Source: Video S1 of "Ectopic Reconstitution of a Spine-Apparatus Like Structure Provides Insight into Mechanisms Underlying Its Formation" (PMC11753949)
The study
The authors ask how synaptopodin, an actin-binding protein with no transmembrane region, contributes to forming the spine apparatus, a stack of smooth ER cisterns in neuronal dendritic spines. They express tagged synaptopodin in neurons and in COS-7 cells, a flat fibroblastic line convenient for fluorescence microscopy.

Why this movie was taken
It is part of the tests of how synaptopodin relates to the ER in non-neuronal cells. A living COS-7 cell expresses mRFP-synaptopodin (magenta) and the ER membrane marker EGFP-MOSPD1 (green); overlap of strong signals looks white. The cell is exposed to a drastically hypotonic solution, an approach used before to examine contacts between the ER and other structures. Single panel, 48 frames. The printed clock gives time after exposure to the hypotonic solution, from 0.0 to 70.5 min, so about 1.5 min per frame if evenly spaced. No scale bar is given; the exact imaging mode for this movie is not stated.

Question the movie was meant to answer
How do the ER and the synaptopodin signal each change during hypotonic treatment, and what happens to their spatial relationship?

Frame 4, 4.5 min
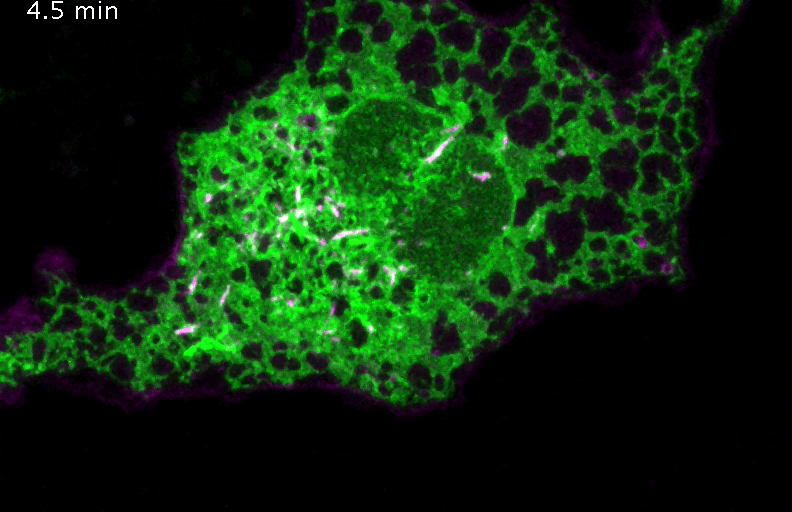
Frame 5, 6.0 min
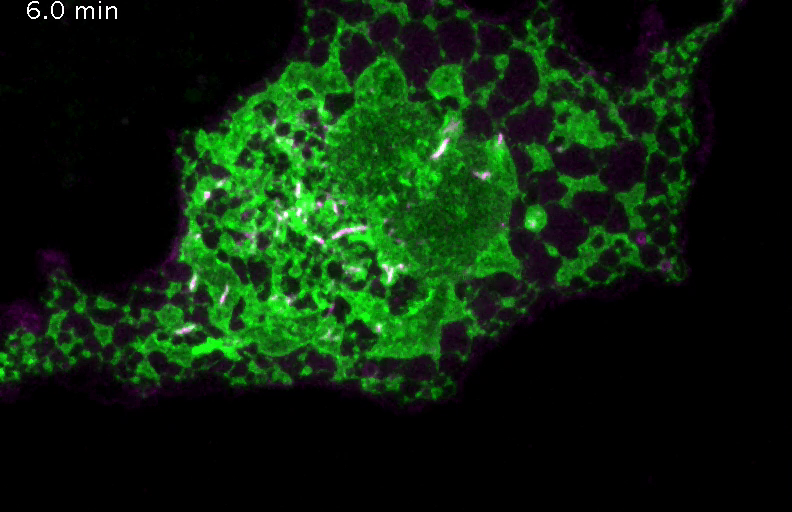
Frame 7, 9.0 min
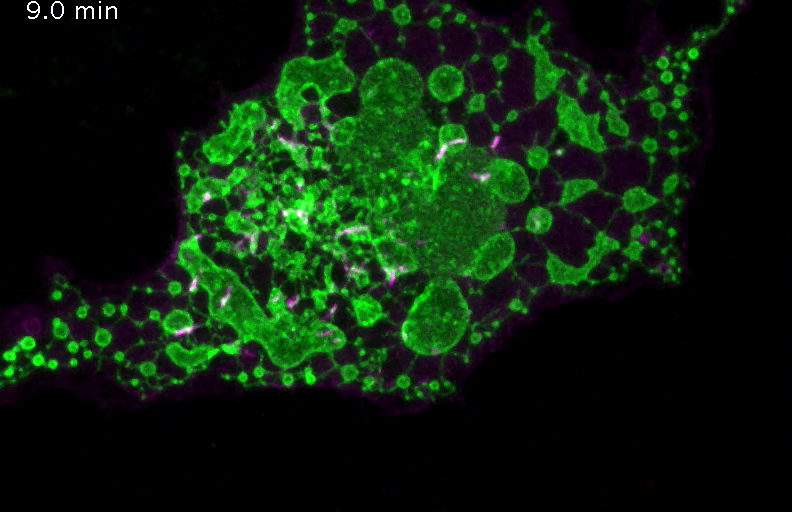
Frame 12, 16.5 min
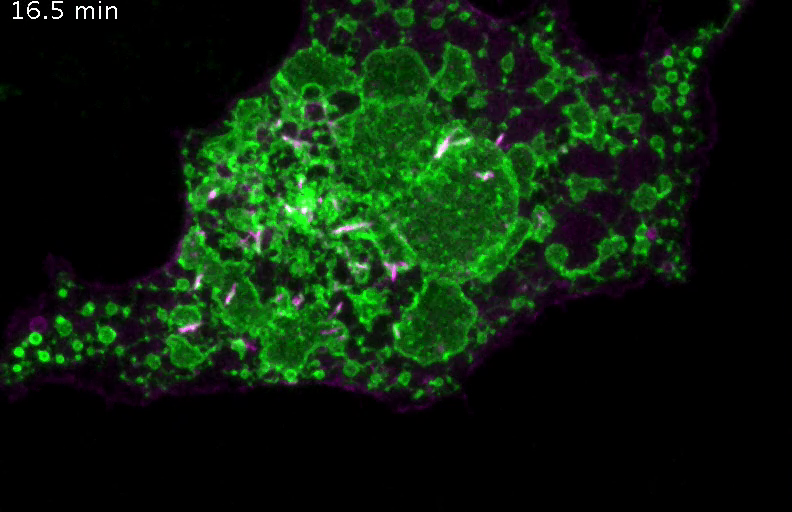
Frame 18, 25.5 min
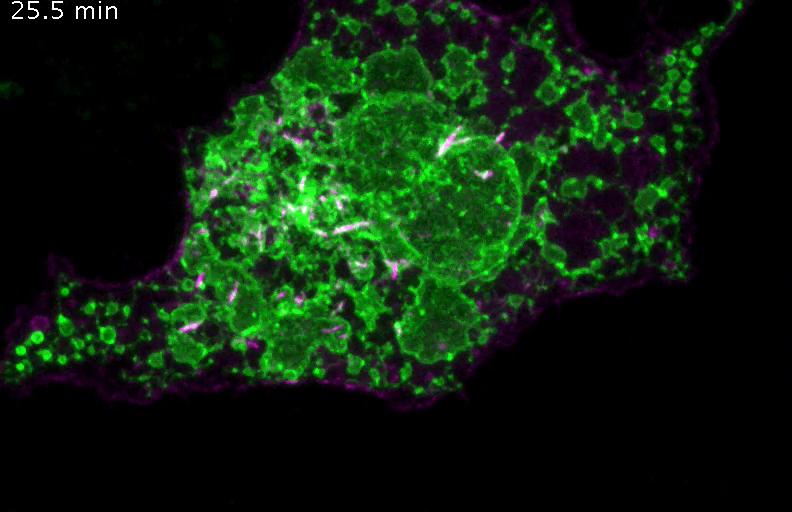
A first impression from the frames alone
A compact ER patch ringed by synaptopodin bars stays condensed while nearby ER vesiculates. From about 4.5 min one central MOSPD1 patch stands out as the ER around it opens. It stays bright and compact through the first swelling and slack phase, and is seen again at 54-61.5 min in the second swelling. Short synaptopodin bars sit on or around it throughout. Most nearby ER becomes rimmed vesicles or sacs. One speculative reading is a stack or tight cluster of cisterns that synaptopodin, actin or partners hold too closely to inflate, a loose parallel to the spine apparatus. Alternatives are ordinary thick juxtanuclear ER, unresolved small vesicles, or ER aggregated by overexpressed EGFP-MOSPD1. It is weak in the basal views (40.5, 48-51 min) and looks more vesicular by 67.5-70.5 min, so its resistance is not proven.

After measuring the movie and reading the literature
Bright ER patch outlasts swelling; stack not shown
In the one water-swollen cell filmed, a bright clump of internal membrane beside rods of the protein synaptopodin stands out while the membrane around it breaks into bubbles, but it comes and goes with focus and nothing available shows that it is a protected stack and not a crowd of small bubbles.

The claim needs three tests that cannot be run here: what lies inside the patch (z-stack, EM or luminal marker), whether it swells less, and whether it depends on synaptopodin. All evidence is one patch in one cell.

Seen: as the ER opens after about 6 min, one central MOSPD1 patch is the largest bright component in 35 of 41 evaluable frames. It loses that place in 6 of 41, at 40.5 and 46.5-52.5 min, and returns in a single step at 54 min exactly when the synaptopodin pattern switches from the lower to the upper focal plane. The gaps are best read as focus. At the lower plane the same spot holds ordinary rimmed vesicles and a sac with bars on its rim.

Synaptopodin bars are concentrated there: 0.15-0.23 of the nearby area against about 0.04 in random central windows, in 10 of 10 frames sampled. This supports a special site, although it was picked after looking, and the bars form an arc and not a ring. Conversely, only 0-5 of 24-31 bars per frame have bright ER beside them, nearly all near this site, so a bar alone does not make such a patch.

The interior is the weak point for every reading. About half of the patch is clipped until 36 min. A ring detector finds no lumen there in the first swelling, which goes against the vesicle reading as far as clipping permits. In the second it finds a hole persisting over frames 37-42, stronger than in nuclei and as strong as in known vesicles. The hole lies between two lobes, and one lobe remains solid. The late loss of the patch is confounded by focus and fading.

By inference, the likeliest content is overlapping small vesicles and tubules in thick juxtanuclear ER, some joined by synaptopodin bars (about 55%). The source already reports that arrangement: 90% of elements still touch ER at 60 min and 65% lie between ER vesicles, and Figure 2D shows compact clumps of both signals among swollen vesicles. A protected cluster of cisterns is possible, given that paper's EM of apposed cisterns, but its stated exclusion of MOSPD1 from spine-apparatus-like stacks argues against that particular parallel; those stacks come from another construct. An overexpression aggregate or Golgi-region membrane is not excluded.

What is left as new is small: one bright clump of a kind already pictured can be followed to about 66 min when in focus. Resistance and mechanism remain untested.

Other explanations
(1) Synaptopodin/actin-held cluster or stack of cisterns that inflates less: about 15%. Needed tests (EM, luminal marker, no-synaptopodin cell) cannot be run. For: bars enriched at the site in 10 of 10 frames, solid lobe, source EM of this construct with actin bundles between apposed cisterns, and Fig 2D, which shows compact white MOSPD1/synaptopodin clumps between swollen vesicles. Against: the source says MOSPD1 is excluded from SALs, though those come from an ER-anchored fusion; only 0-5 of 24-31 bars per frame have a bright ER flank, nearly all near this site, so a bar is not sufficient; bar enrichment also holds in frame 36 with no bright patch.
(2) Overexpression aggregate or organised smooth ER: about 15%. For: single, bright; such ER structures from overexpression are known. Against: not separable before swelling, irregular outline. Low-expression control unavailable.
(3) Golgi or pericentrosomal membrane that vesiculates less: about 15%. For: position; giant Golgi vesicles less frequent in hypotonic COS-7 cells. Against: no Golgi marker, and MOSPD1 is used as an ER marker.
Clipping and refocusing do not make the patch, but can make it look solid and make it come and go.

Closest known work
Nearest: PMC11753949 (source; opened, passages and figures): same treatment and markers, bars retained at ER-vesicle junctions, Fig 2D clumps of both signals. Left as new: only that one such bright MOSPD1 clump, in one cell, can be followed from about 7.5 to 66 min whenever the upper plane is in focus. PMC11042382 (opened, passages; preprint): same hypotonic passage. PMC11069511 (opened, passages): hypotonic COS-7 cells form giant ER vesicles and many tiny vesicles; no synaptopodin or resistant patch in passages read. PMC9586327 (opened, passages): synaptopodin assemblies in COS-7; no hypotonic test in passages retrieved. PMC8430881 (opened, passages): overexpression-induced OSER in plants; no swelling result retrieved. PMC2737311, PMC3618057, PMC7804115 (not opened, listings only): OSER in other systems. A PNAS 117:7225 (2020) paper in the preprint's reference list, adjacent to the MOSPD1 citation and from memory King et al., was not found or read.

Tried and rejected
Drift by whole-frame phase correlation: up to about 18 px in y with a 10.8 px jump at frame 27; the patch was relocated in each frame. Fixed threshold 180: merges with whole ER in frames 1-3. Threshold scaled to cell mean: not evaluable in frames 1-5 and 16-17. Counting dark dips: no discrimination. First ring-detector run had positive-control boxes on empty background, scoring 0, and was discarded; the repeat used boxes on vesicles, but separation from non-vesicle cytoplasm is modest (in frame 18 the central median was 39 against 32-46 for known vesicles), so it is supporting evidence only. No duplicated frames: every consecutive difference above 4.4 grey levels. Cannot be run here: EM, z-stack, luminal marker, cells without synaptopodin, another ER marker.

